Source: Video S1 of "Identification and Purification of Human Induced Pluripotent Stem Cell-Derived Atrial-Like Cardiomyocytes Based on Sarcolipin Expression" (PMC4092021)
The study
The authors put a bacterial artificial chromosome reporter into wild-type human induced pluripotent stem cells, so that the red fluorescent protein tdTomato is driven by the regulatory regions of the sarcolipin (SLN) gene. The cells are differentiated along a cardiac lineage as embryoid bodies, using BMP4, Activin A and IWR-1, and the red cells are then characterised.

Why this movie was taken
Embryoid bodies were dissociated into single cells to look at the phenotype of individual tdTomato-positive (red+) cells. One panel, red fluorescence on a dark background; red is the tdTomato reporter, not a calcium or voltage dye, and brightness differs between cells. No stimulation or drug is mentioned. Scale bar 75 µm. No clock is printed, and the frame interval, microscope and day of differentiation are not stated for this movie. The file has 604 frames but only about 75 distinct ones, so many frames are repeats.

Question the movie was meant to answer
What behaviour, if any, do single red+ cells show on their own after dissociation, and does it differ from cell to cell?

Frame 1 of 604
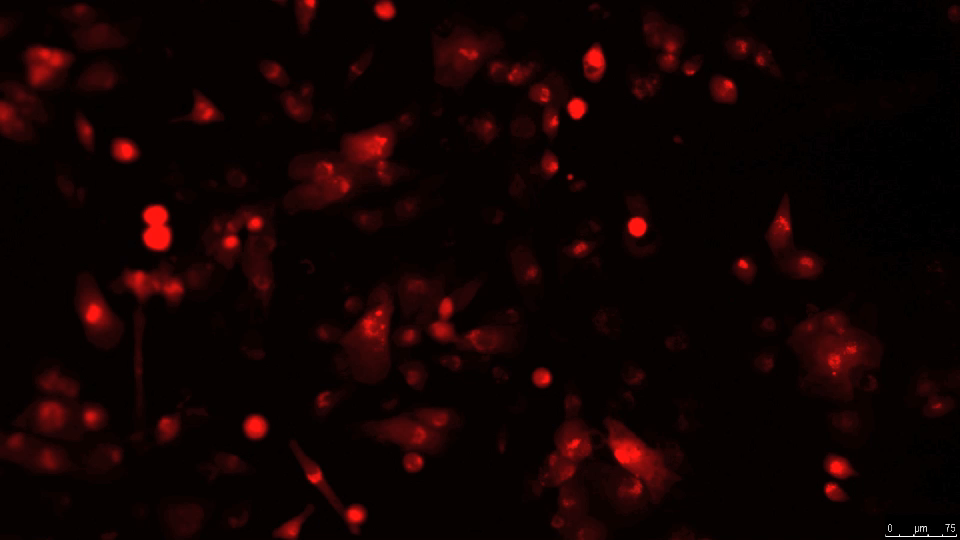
These are human iPSC-derived cells, freed from embryoid bodies and replated, that have switched on the SLN regulatory regions and so make tdTomato. Sarcolipin is a small sarcoplasmic reticulum protein that restrains the calcium pump SERCA; in the human heart it is enriched in atrial muscle, so the reporter suggests an atrial-like programme without proving it. Immature cardiomyocytes often beat unprompted: membrane currents and calcium released from the reticulum bring the cell to threshold, calcium rises, myofilaments shorten, and SERCA and Na/Ca exchange clear it. Dissociation removes the tissue's pacing, so each isolated cell must rely on its own rhythm. Because tdTomato reports expression rather than calcium, a beat would appear only as movement of the cell.

The population is already mixed. Some cells have re-attached and spread into broad or spindle shapes, one with a long thin process, while others stay round and compact, probably loosely attached or dying; their brilliance partly reflects thickness. Reporter levels range from faint to saturating, and many spread cells hold bright granules around the nucleus, perhaps tdTomato collected in lysosomes. Several cells still touch in small clusters, where neighbours could couple or tug one another. A single frame cannot show whether any cell is contracting.

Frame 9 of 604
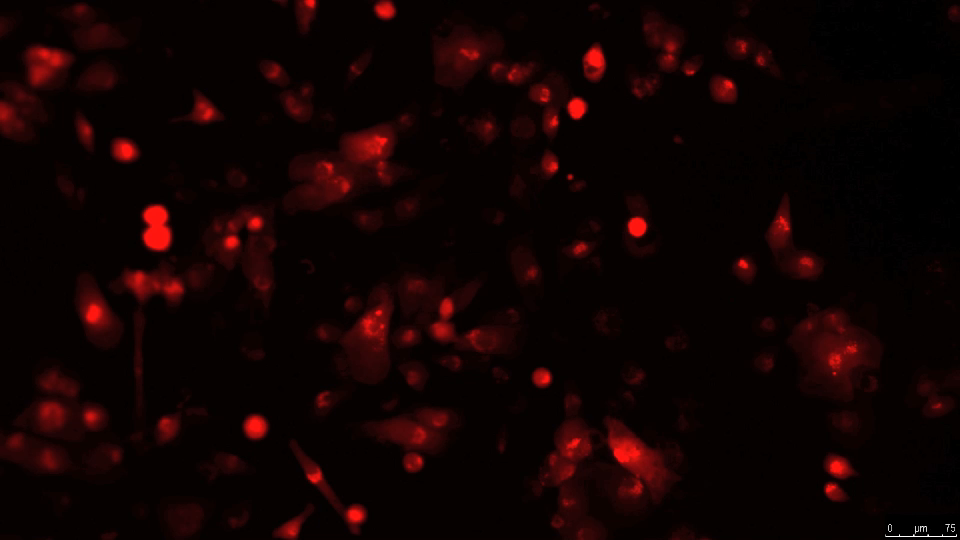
Several groups of spread red+ cells change position together over this short interval, while compact round cells hold still. The clearest change is in the broad, well-spread patch of one or more cells set apart from the main group, where the granular bodies at one edge shift about 1.5 µm outward. The large granular spread cell in the central cluster, a second group of spread cells and a compact cell among touching neighbours each shift about 0.6-0.7 µm in their own directions.

Isolated round cells move by no more than about 0.1 µm, and the moving cells do not share one direction, which argues against drift of the whole field. Myofilament shortening or its release could pull organelles this way, because granules act as passive markers of cytoplasmic strain. If the inward position at frame 1 is the contracted one, these cells were caught relaxing. The interval holds only one change of image, so a single displacement without return cannot yet be called a beat, and vesicle movement remains possible in any one cell.

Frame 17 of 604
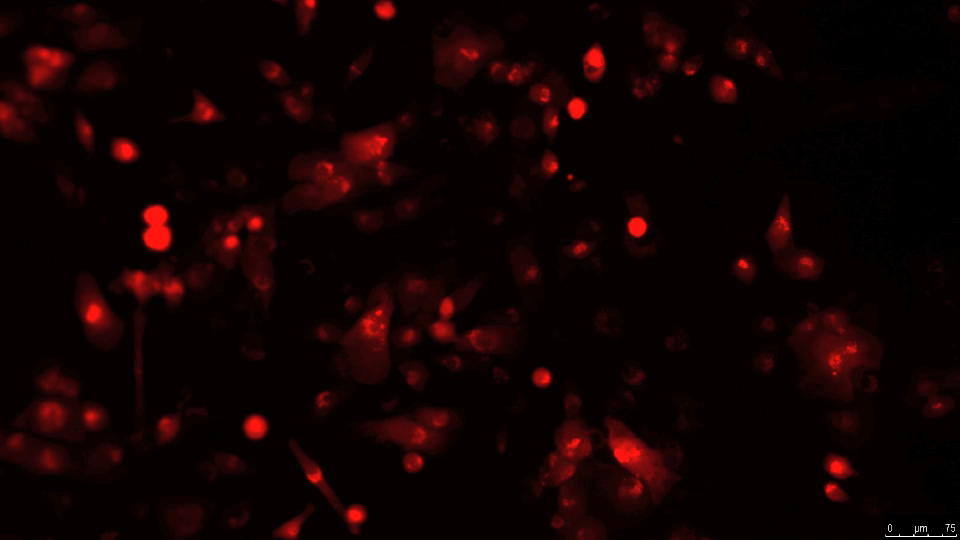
The red+ cells show little movement over this interval. In the broad patch, the granular bodies at the edge stay within about half a micrometre of the position they had just taken, and the central perinuclear granules and outer margin hold still. The neighbouring tapered cell and its rounder partner also keep their shape. The largest shift, about 0.6 µm, is in a small cell of the central cluster, and most other cells move by 0.4 µm or less.

So the cells that moved together a moment earlier now hold a common position, as expected if they had relaxed and were resting, with calcium low and myofilaments slack. No fresh shortening is visible, and nothing here proves that the earlier change was a beat. The interval contains only one new time point, which makes it a weak test of rhythm. The unchanged tdTomato pattern says nothing about calcium.

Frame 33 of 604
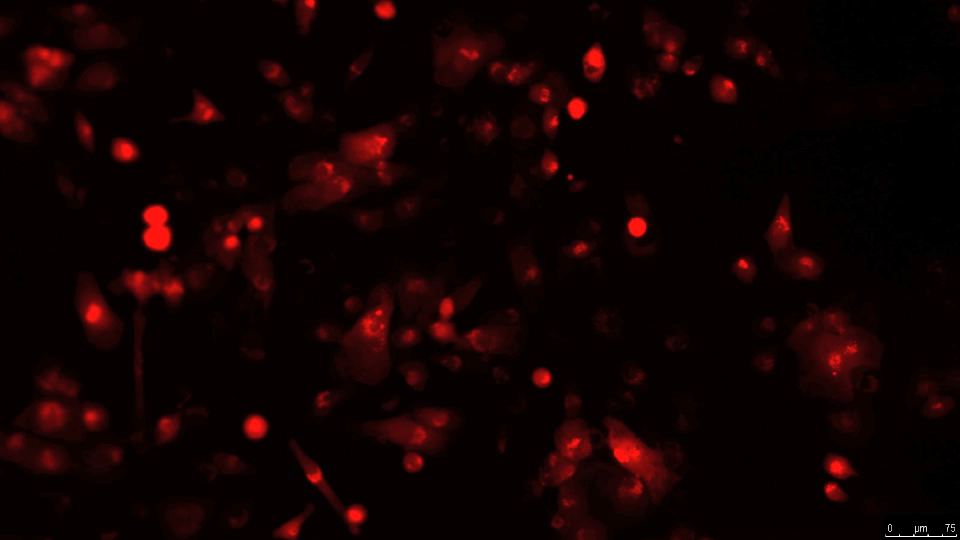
The central cluster makes a brief excursion and recovers within this interval, the first complete out-and-back movement here. At frame 25 the lower of two compact, touching cells has moved about 1.2 µm and a small neighbouring cell about 1.7 µm, both toward the side where the large granular spread cell lies. The tapered cell touching the compact cell moves about 0.8 µm the same way. By frame 33 all three are back within about 0.3 µm of where they started, while isolated round cells do not move.

A quick displacement followed by full recovery fits a contraction in which myofilaments shorten and elastic recoil restores the cells as calcium is cleared. Crawling or adhesion slippage would not be expected to reverse so exactly. Because the cells touch, one contractile cell may be carrying the others. The edge of the broad patch shifts by less than half a micrometre in these images. The two endpoints alone look still, so brief contractions can fall between compared frames. The steady tdTomato level is expected of a stable reporter protein and does not track beats.

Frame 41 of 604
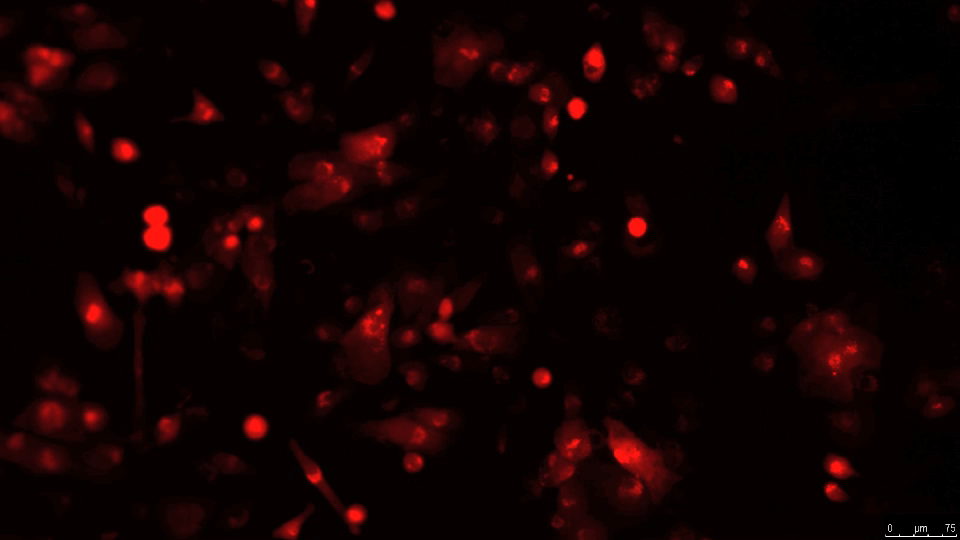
The central cluster is displaced again in the same direction as at frame 25, and more strongly. The lower compact cell moves about 1.7 µm and its upper partner about 1 µm toward the side of the large granular spread cell, and the tapered cell, whose tip touches the lower cell, follows by about 0.8 µm. The lower cell therefore opens a gap of roughly 1 µm from the tapered cell's body. The granular spread cell itself shifts only about 0.3 µm, and isolated round cells stay fixed.

Movement is not confined to this cluster. The granular bodies at the edge of the broad patch shift about 1 µm inward, a small separate cell moves about 1.3 µm, and another group of spread cells about 0.7 µm, each in its own direction. Such diverging movements exclude a shift of the whole field and fit cells contracting at nearly the same moment. Because the compact cell moves ahead of the tapered one, the pull probably comes from the opposite side, perhaps from a dim spread cell beneath, with the compact pair carried through its contacts. No return is included in this interval.

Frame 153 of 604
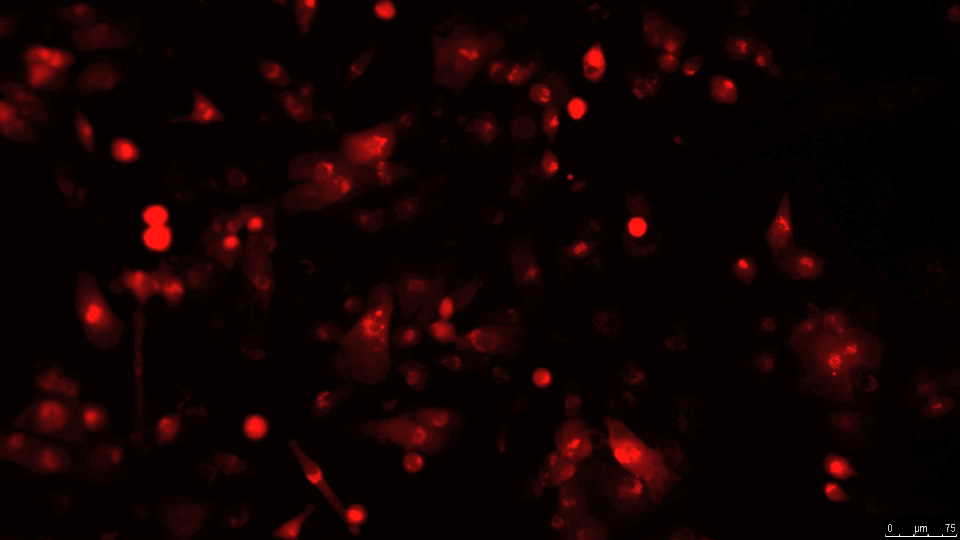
Spread red+ cells contract and relax repeatedly during this interval, although the two end frames show no lasting change of shape. In the central cluster the lower compact cell is carried 0.9-1.7 µm away from the tapered cell in the images at frames 81, 97, 121 and 137, and is back near its resting place in between. At frame 153 it lies about 1.5 µm nearer the tapered cell's side than at frame 41.

The granular bodies at the edge of the broad patch do the same, shifting about 1.1-1.3 µm inward at frames 57, 97 and 137 and recovering each time. They are inward again at frame 153, before the compact cell has moved far, so the two places do not move exactly in step. Isolated round cells stay fixed.

Repeated reversible shortening around one resting position is what beating should look like: myofilaments shorten on each calcium rise, and recoil restores the cell as calcium is cleared. Migration or slippage would accumulate. Which cell pulls within the cluster is still uncertain. No cell detaches or migrates, and the adhesions survive every pull.

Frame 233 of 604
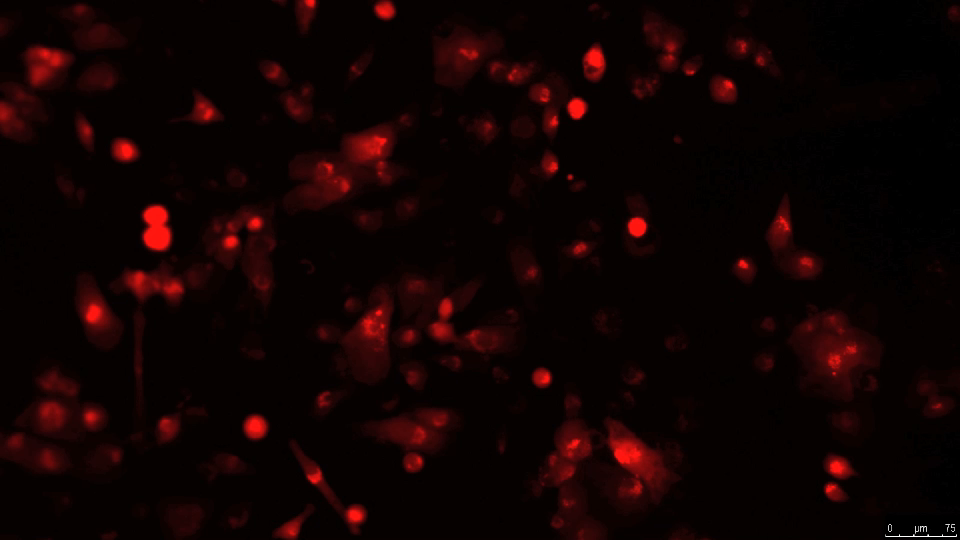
The beating continues in the central cluster and in the broad patch. The lower compact cell is carried away from the tapered cell at frames 177, 217 and 233, by about 1.2-1.8 µm from its resting place, and recovers between them. At frame 233 it is caught part-way through such an excursion, with the tapered cell still close to its own resting position and the large granular spread cell shifted about 0.3 µm the opposite way. The compact cell and the granular cell are therefore drawing together, which suggests that the contractile cell lies between or beneath them, perhaps a dim spread cell.

In the patch, the edge granules lie about 1.4 µm inward at frame 233, while the central granules shift about half a micrometre and the outline stays nearly constant. Other groups of spread cells are displaced in the same image, in various directions, while isolated round cells stay fixed. Cells that are not visibly touching are therefore moving at nearly the same time. Each contraction is fully reversed, with no lasting shortening, but calcium and sarcomeres are not reported here.

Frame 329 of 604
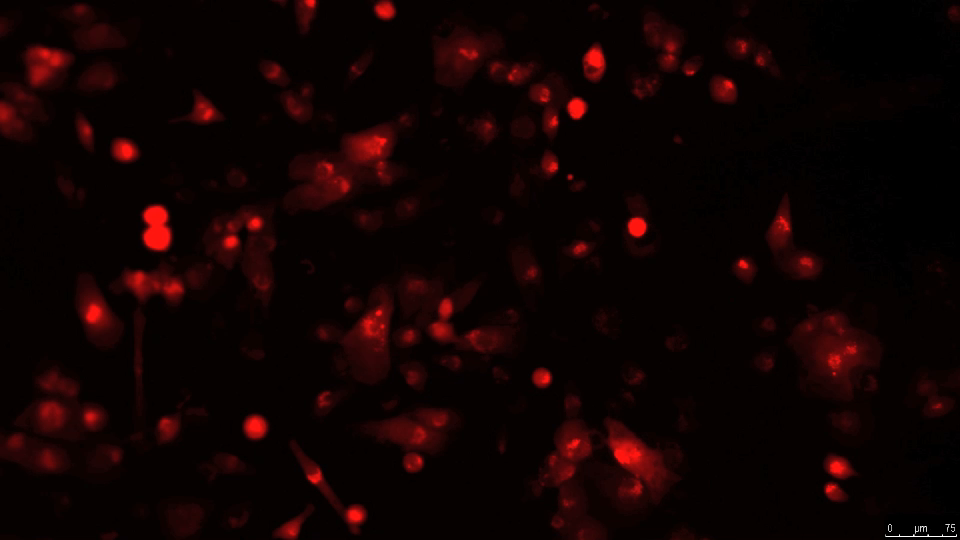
The spread red+ cells keep beating, and the matching end frames conceal it. The lower compact cell makes excursions of about 0.8-1.8 µm at frames 257, 273, 313 and 329 and returns after each of the first three, yet frames 233 and 329 show it in almost the same displaced position. The movement so far repeats about every 19 file frames, so this interval spans almost exactly five cycles and catches the cells twice in the same phase. The absence of net change reflects a steady rhythm rather than rest.

The edge of the broad patch is likewise about 1.4-1.6 µm inward at both ends and returns outward in between. Relaxation keeps pace with contraction, since no cell shows the lasting shortening or rounding expected from calcium overload and contracture. In cardiomyocytes that requires calcium clearance by SERCA and Na/Ca exchange to match each release, though the reporter cannot show it. Different spread groups follow the same cycle, so they are probably coupled or pulled by a shared beating layer. Isolated round cells stay fixed.

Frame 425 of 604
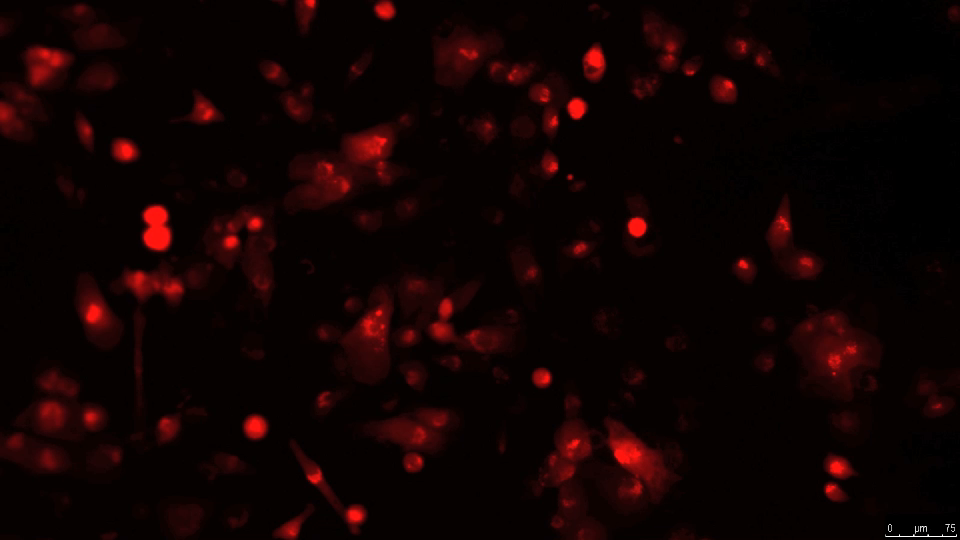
The cluster goes through another run of beats and is again caught in its contracted phase. The lower compact cell is displaced by 1.0-1.6 µm at frames 353, 369 and 409, recovers each time, and at frame 425 lies about 1.2 µm from rest, the same place as at frame 329. Its upper partner is displaced about 0.9 µm at both ends, so the two move together. The edge of the broad patch is again about 1.6 µm inward, with a much smaller shift of its central granules.

The large spread group above is not still: part of it shifts by about half a micrometre, less than the central cluster but with the same repeat. Amplitude therefore differs between cells while the timing is shared. That fits cells that are coupled, electrically or by traction through neighbours and the substrate, but differ in contractile strength or attachment. Isolated round cells show no such movement, though stillness does not show that they are electrically silent.

No cell visibly blebs, retracts or detaches, and the rhythm persists, so imaging has caused no visible damage; tdTomato has lost only a few per cent of its brightness.

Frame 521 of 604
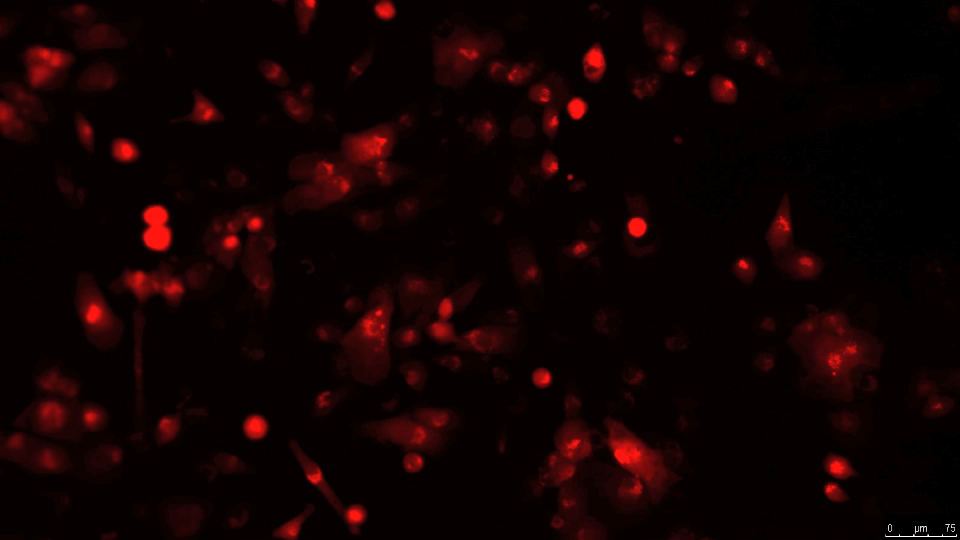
The central cluster continues its repeated beating. The lower compact cell is carried away from the tapered cell at frames 449, 465 and 505, by about 0.8-1.7 µm, and returns to the same resting place each time. At frame 521 it is again about 1.2 µm from rest, on the far side from the tapered cell, exactly where it was at frame 425. It spends most images near the tapered cell and only brief ones away, so the near position is the relaxed one and the distant one is contracted.

The motor is therefore more likely a cell on the side of the granular spread cell than the tapered cell, which follows the compact cell with a short delay. The delay could also be mechanical, as slack contacts tighten.

The edge of the broad patch again lies about 1.6 µm inward, and other spread groups, including the large one above, are displaced in the same image. Isolated round cells stay fixed. Spread cells thus share one rhythm but differ in amplitude and direction, and in this interval none shows a separate rate.

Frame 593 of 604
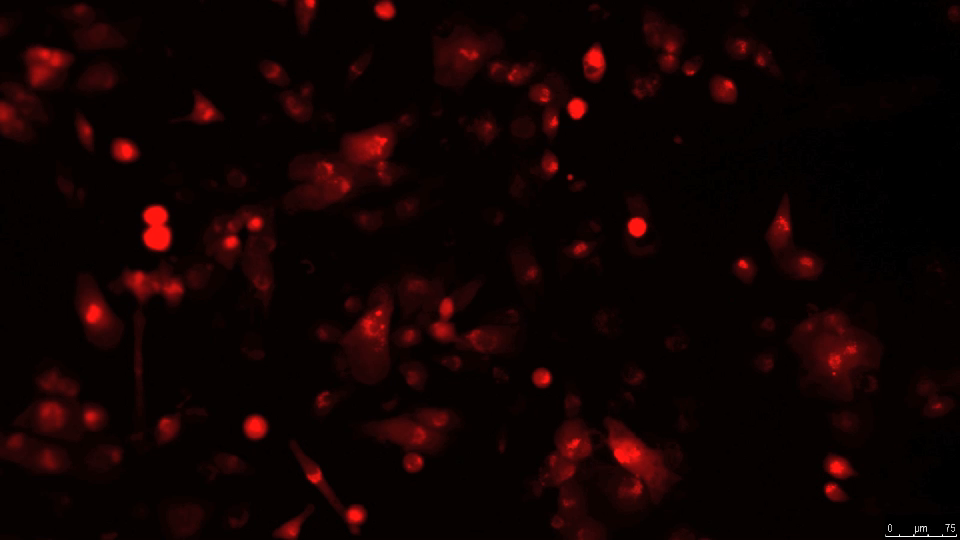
The central cluster is still contracting and relaxing without any mentioned stimulation, and this time it is caught at rest. The lower compact cell makes excursions of about 0.7, 1.6 and 0.8 µm at frames 545, 561 and 577, then lies at its resting place beside the tapered cell at frame 593, about 1.2 µm closer to it than at frame 521.

The edge granules of the broad patch have by then begun to move inward, about 0.8 µm from rest, while the cluster has not yet been displaced. A small lead of the patch over the cluster would fit a later activation of the cluster or slower take-up of tension through its contacts; displacement alone cannot tell these apart.

The other spread groups also continue to cycle, with movements from a few tenths of a micrometre to more than one, and isolated round cells remain still. SLN-reporter expression therefore does not guarantee visible contraction. Because moving cells touch neighbours and may be pulled by them or by cells without tdTomato, the shared motion does not show that each beats independently.

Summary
These iPSC-derived cells express tdTomato from SLN regulatory regions, suggesting an atrial-like programme (SLN is largely atrial in the heart, PMC7862643). In cardiomyocytes generally, spontaneous depolarisation raises calcium, myofilaments shorten, and SERCA and Na/Ca exchange clear calcium so the cell relaxes. Here only mechanical effects are visible.

From frame 1 to 593 no red+ cell visibly spread, detached or died, and reporter brightness fell only about 3%. Beneath this stability many cells beat. Of 94 bright sites sampled across the field, some in the same cell, 68 moved clearly with one shared period of about 19 file frames (2.4 distinct images), some 31 cycles in all. The largest movements, about 1.5-1.8 µm, were in the central cluster and at the edge of the broad patch; other spread groups moved from a few tenths of a micrometre to about 1 µm, in different directions. The cycle kept its timing from start to end. The clearer changes every 40-56 frames in the kymograph are beats that happened to be sampled near their peak, not the beat interval. Real time is unknown, and with so few images per cycle a faster true rhythm cannot be excluded.

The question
Without any mentioned stimulation, spread red+ cells probably contract spontaneously and rhythmically: frames 17, 25 and 33 show displacement and recovery, and the pattern recurs throughout. Still round cells and diverging directions exclude drift or vibration of the whole field. Behaviour differs between cells in amplitude, direction and phase, and some, mostly round and compact, move by less than 0.1 µm. No second beat rate was found. Isolated human stem-cell-derived cardiomyocytes beat at widely scattered intervals (PMC8178324), so one common rhythm suggests that these cells are coupled, through contacts, through cells without tdTomato, or through the substrate. Some may be moved passively. The movie therefore shows beating in the replated culture but does not show independent beating of single red+ cells, and it does not reveal different intrinsic rates. Stillness does not prove electrical silence.

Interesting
1. The compact cell rests near the tapered cell and is briefly carried away from it, toward the granular spread cell, which moves the opposite way early in the beat; the tapered cell follows later. The motor is therefore probably a cell between or beneath them, contrary to a tapered-cell motor. Confidence is moderate. Fast phase-contrast imaging with traction-force and calcium measurements would identify it.

2. Cells without visible contact share one rhythm. Unlabelled bridging cells could explain this; in other cultures cardiomyocyte networks linked by fibroblasts can synchronise (PMC3123623). I am confident of the shared period but not of its cause. Calcium imaging of all cells, with gap-junction block or truly sparse plating, would separate electrical coupling, mechanical pull and passive motion.

3. Reporter brightness does not predict motion: several very bright round cells stay still. Poor adhesion, immature sarcomeres, death or thickness could explain this. I am confident of the mismatch but not its cause. Viability dye, calcium imaging and subsequent troponin and α-actinin staining would separate these.

4. Bright perinuclear granules persist in many spread cells and move with the beat, so they serve as strain markers. They may be tdTomato accumulating in lysosomes, but that identity is a guess, which LysoTracker or LAMP1 staining would test.

